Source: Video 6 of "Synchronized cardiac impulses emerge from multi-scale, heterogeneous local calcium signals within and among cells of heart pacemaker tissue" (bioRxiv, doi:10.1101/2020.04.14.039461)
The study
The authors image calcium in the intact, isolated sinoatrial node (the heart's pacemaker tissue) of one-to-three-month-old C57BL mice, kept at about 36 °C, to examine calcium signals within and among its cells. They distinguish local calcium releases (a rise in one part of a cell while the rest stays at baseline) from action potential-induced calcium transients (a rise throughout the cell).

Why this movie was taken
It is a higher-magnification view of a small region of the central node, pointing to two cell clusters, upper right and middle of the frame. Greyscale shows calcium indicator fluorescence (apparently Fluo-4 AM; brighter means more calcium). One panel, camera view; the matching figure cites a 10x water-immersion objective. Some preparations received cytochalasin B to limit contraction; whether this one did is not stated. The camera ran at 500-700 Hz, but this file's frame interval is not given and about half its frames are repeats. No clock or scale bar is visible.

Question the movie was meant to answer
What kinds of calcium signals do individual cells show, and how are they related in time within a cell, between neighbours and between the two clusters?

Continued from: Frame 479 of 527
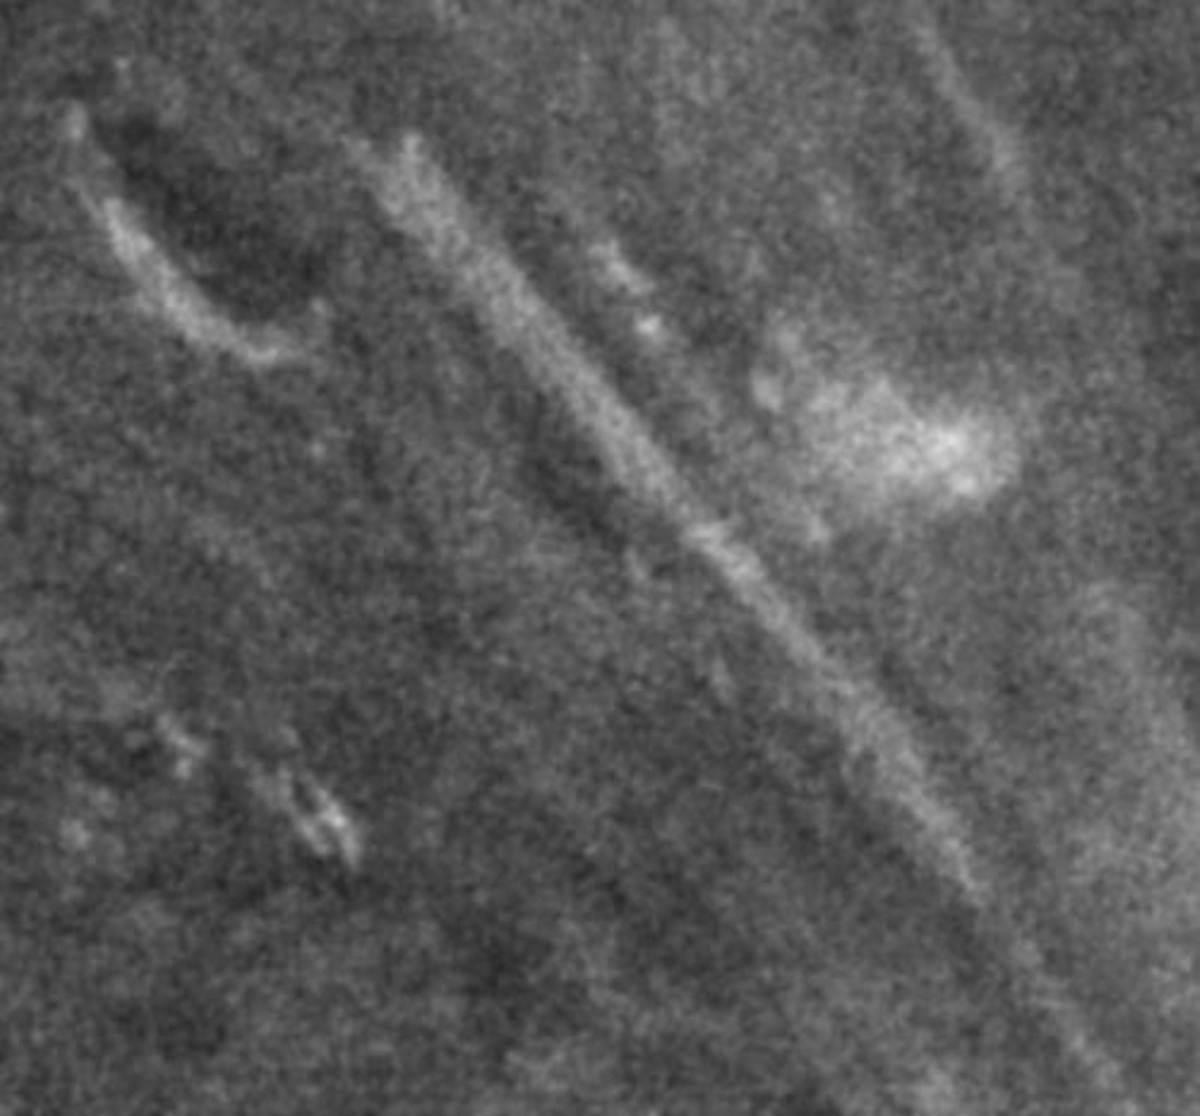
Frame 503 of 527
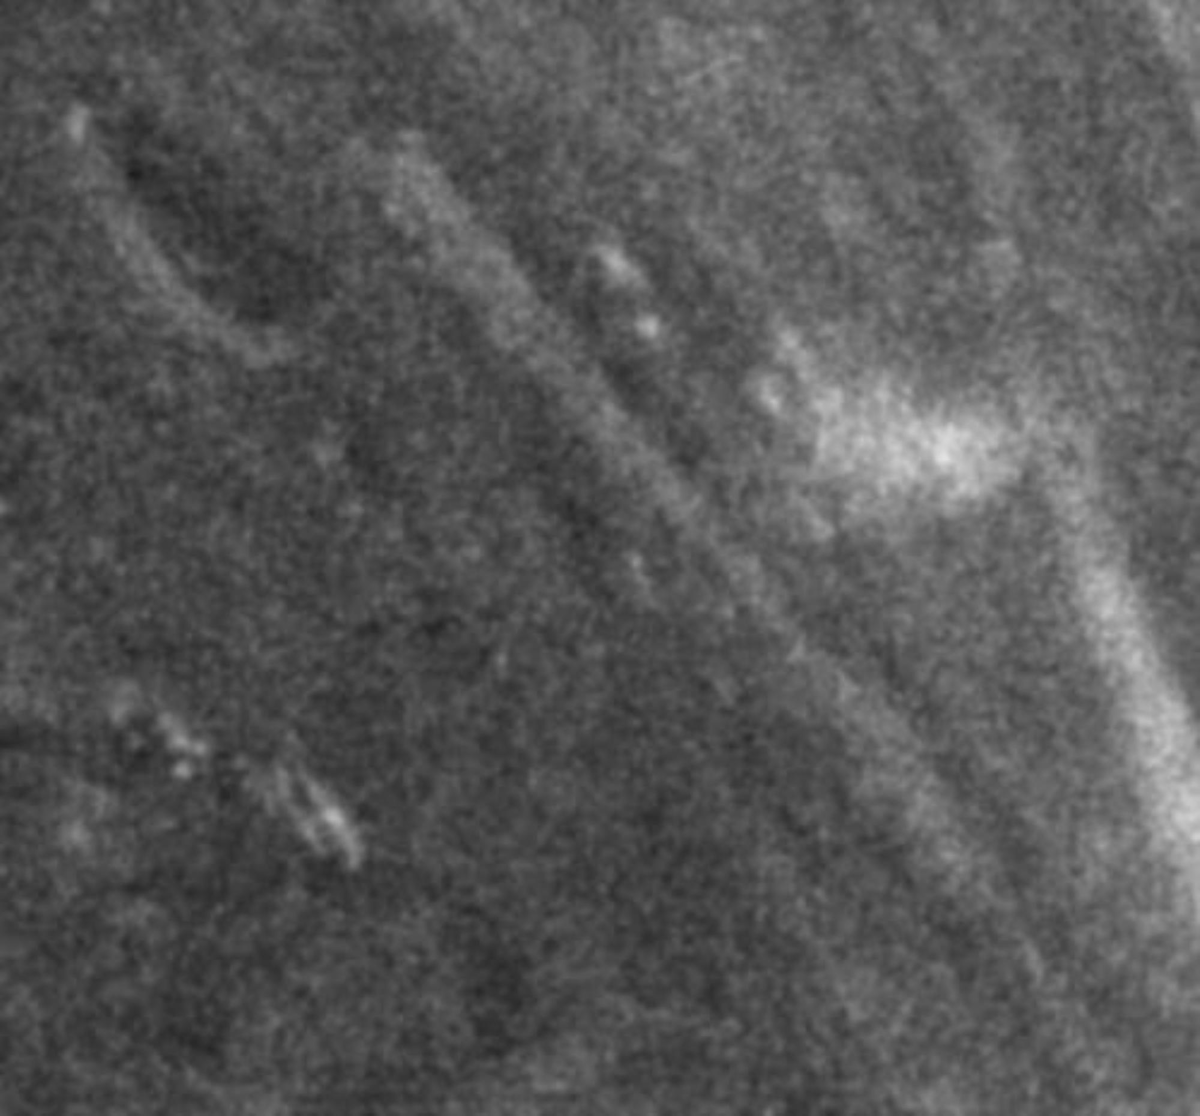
The central group completes its action potential-induced transient, and the strand beyond the patch starts its next one about 19 frames after the central firing, roughly twice the delay of the first cycle. Central calcium peaks within a few frames, with the narrow lower continuation now fully bright, then declines more slowly. The narrow middle stretch dims early and the upper part stays brightest, while the curved cell fades in step.

The strand beyond the patch has settled near rest before it lights along its length within one or two frames, its dimmer end beside the patch no later than the rest. The far upper-edge strand rises too; the thin upper-right cell only fades.

Because central calcium is still raised when the strand fires, the central cells may be refractory, which could explain why this firing never captures them. The delay has slipped by about 2 frames per cycle, with a smaller step this time, so strict locking is unlikely, while weak coupling between unequal pacemakers still fits. Only a diffuse haze precedes the strand's transient, so visible local release is not needed to explain it.

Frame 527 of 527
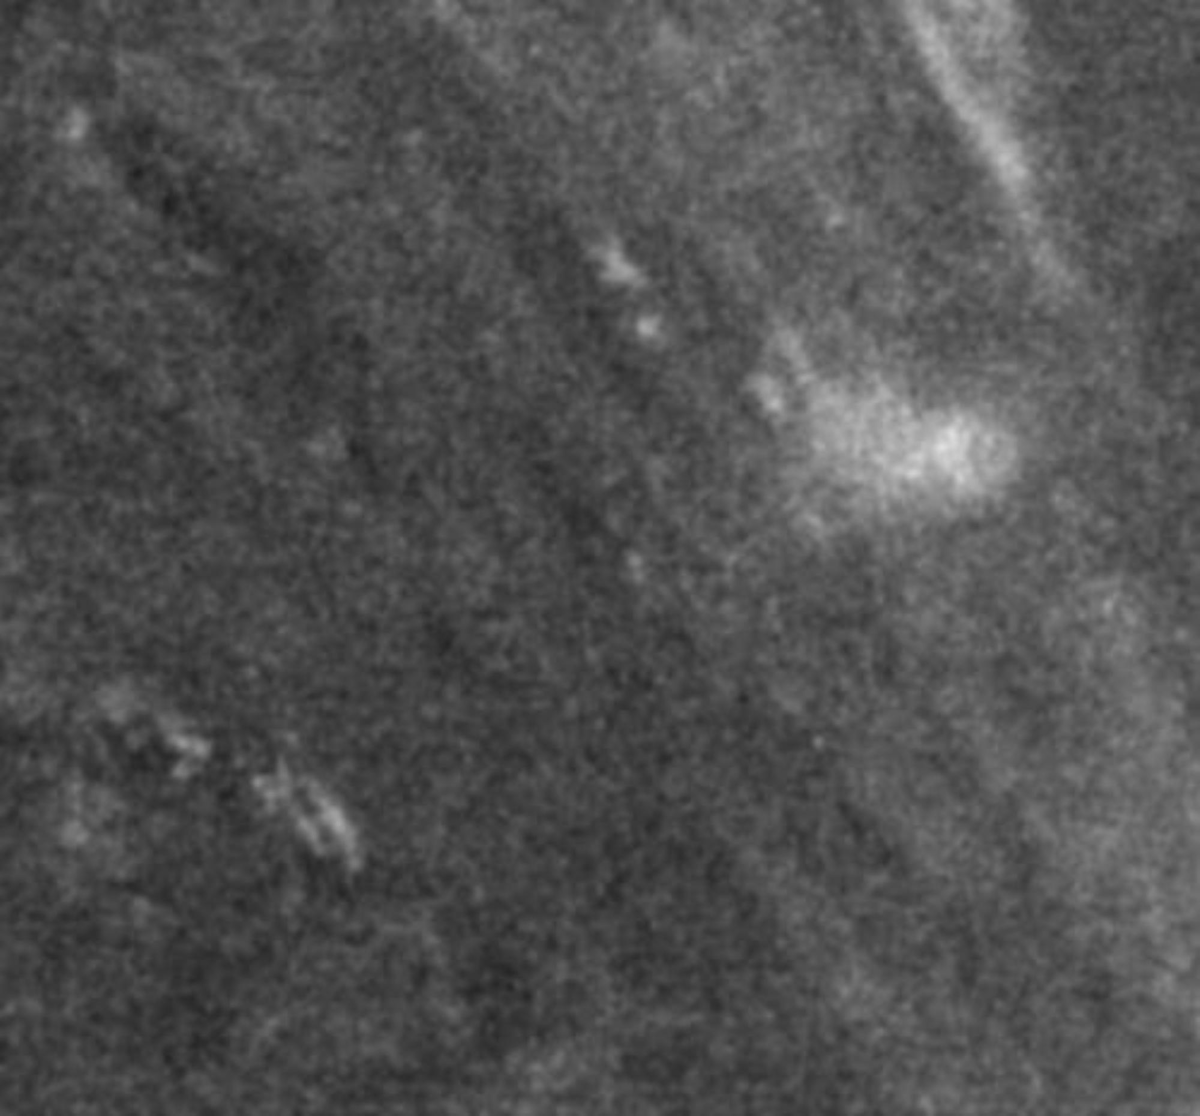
The thin upper-right cell fires an action potential-induced transient as its neighbours return to diastole. The central strand and curved cell reach background first. The strand beyond the patch then decays slowly, its end beside the patch dimming before the middle, the same gradient as in earlier recoveries. Only when it is almost at rest does the thin cell light, its upper part first and its lower end within a few frames, again about 2 frames after the broader cell beside its top.

This firing comes about 92 frames after its last, against 105 before that and 86 for the central group, and later in the central cycle than last time. Its rhythm therefore still varies, favouring loose coupling or variable conduction over fixed locking.

Overall, this small region shows whole-cell transients at different rates and phases. A central group fires nearly once for every two firings of the strand beyond the patch, with a phase that slips from cycle to cycle, and each central firing follows a build-up of probable local releases in the strand and in the dim cells around it. Calcium alone cannot show whether those releases trigger the firing or how strongly the groups are coupled.

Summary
Pacemaker cells of the sinoatrial node combine sarcoplasmic reticulum calcium release with membrane currents to reach threshold. The action potential then triggers release throughout the cell, and SERCA and the sodium-calcium exchanger clear it. Here the cells fired in groups, not as one sheet. The central strand and curved cell, with several fainter strands, fired together near frames 57, 142, 225, 308, 391 and 478, every 83 to 86 frames; real intervals are unknown. Before every one of these firings, small spots appeared in the central strand and in dim cells flanking it, about 15 to 38 frames ahead, and spread as slow fronts. The strand beyond the bright patch fired every 42 to 45 frames, about twice per central cycle, without such foci. Its delay after the central firing grew from about 9 to 19 frames. The thin upper-right cell fired at variable phases (12, 116, 205, 328, 433 and 525, with a small transient near 261). The bright patch and frayed strand stayed nearly constant, so they probably do not report active calcium cycling.

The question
The movie answers most of this. Individual cells show two kinds of signal: whole-cell transients (309, 415, 527) and probable diastolic local releases, seen in all six build-ups of the central group (for example 136, 222, 305, 387 and 476). Within the central strand, release fronts crept over a small part of its length in about 30 frames, then the whole strand filled within about two (223 to 225, 477 to 479), which suggests electrical excitation over a calcium wave. Among neighbours, flanking cells released calcium locally before the strand and curved cell fired together; one streak below the strand showed releases but little further rise at firing, so it may not have fired itself. In the upper-right cluster, the thin cell followed a broader neighbour by 1 to 3 frames but kept no fixed order with the strand beyond the patch. Between clusters, firing was out of phase, near two to one but slipping by about 2 frames per cycle. Causation and coupling strength remain unresolved.

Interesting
1. Local release built up over several neighbouring cells before each central firing. It could help the group reach threshold through exchanger current, or simply accompany a shared diastolic depolarization. I am confident of the order, not the cause. In one model, oscillating local releases in non-excitable cells drive firing in a weakly coupled neighbour that cannot pace itself (PMC9780451). Voltage imaging with calcium, and blocking ryanodine receptors or the exchanger, would test this.

2. The two clusters ran close to two to one, with a slipping phase. This argues against rigid locking and against a fixed conduction path with alternate beats blocked; weakly coupled or independent pacemakers fit better. Six cycles cannot exclude slow or intermittent entrainment. Longer recordings, and altering gap-junction coupling or pacing the faster strand, would help.

3. The thin upper-right cell changed its firing order, gave one transient of about a third the usual height after a short interval (261), and held calcium for about 27 to 36 frames at half height, against about 17 to 18 in its neighbour. Incomplete recovery, slower clearance or a longer action potential could contribute. Voltage recording and SERCA or exchanger inhibition would help.

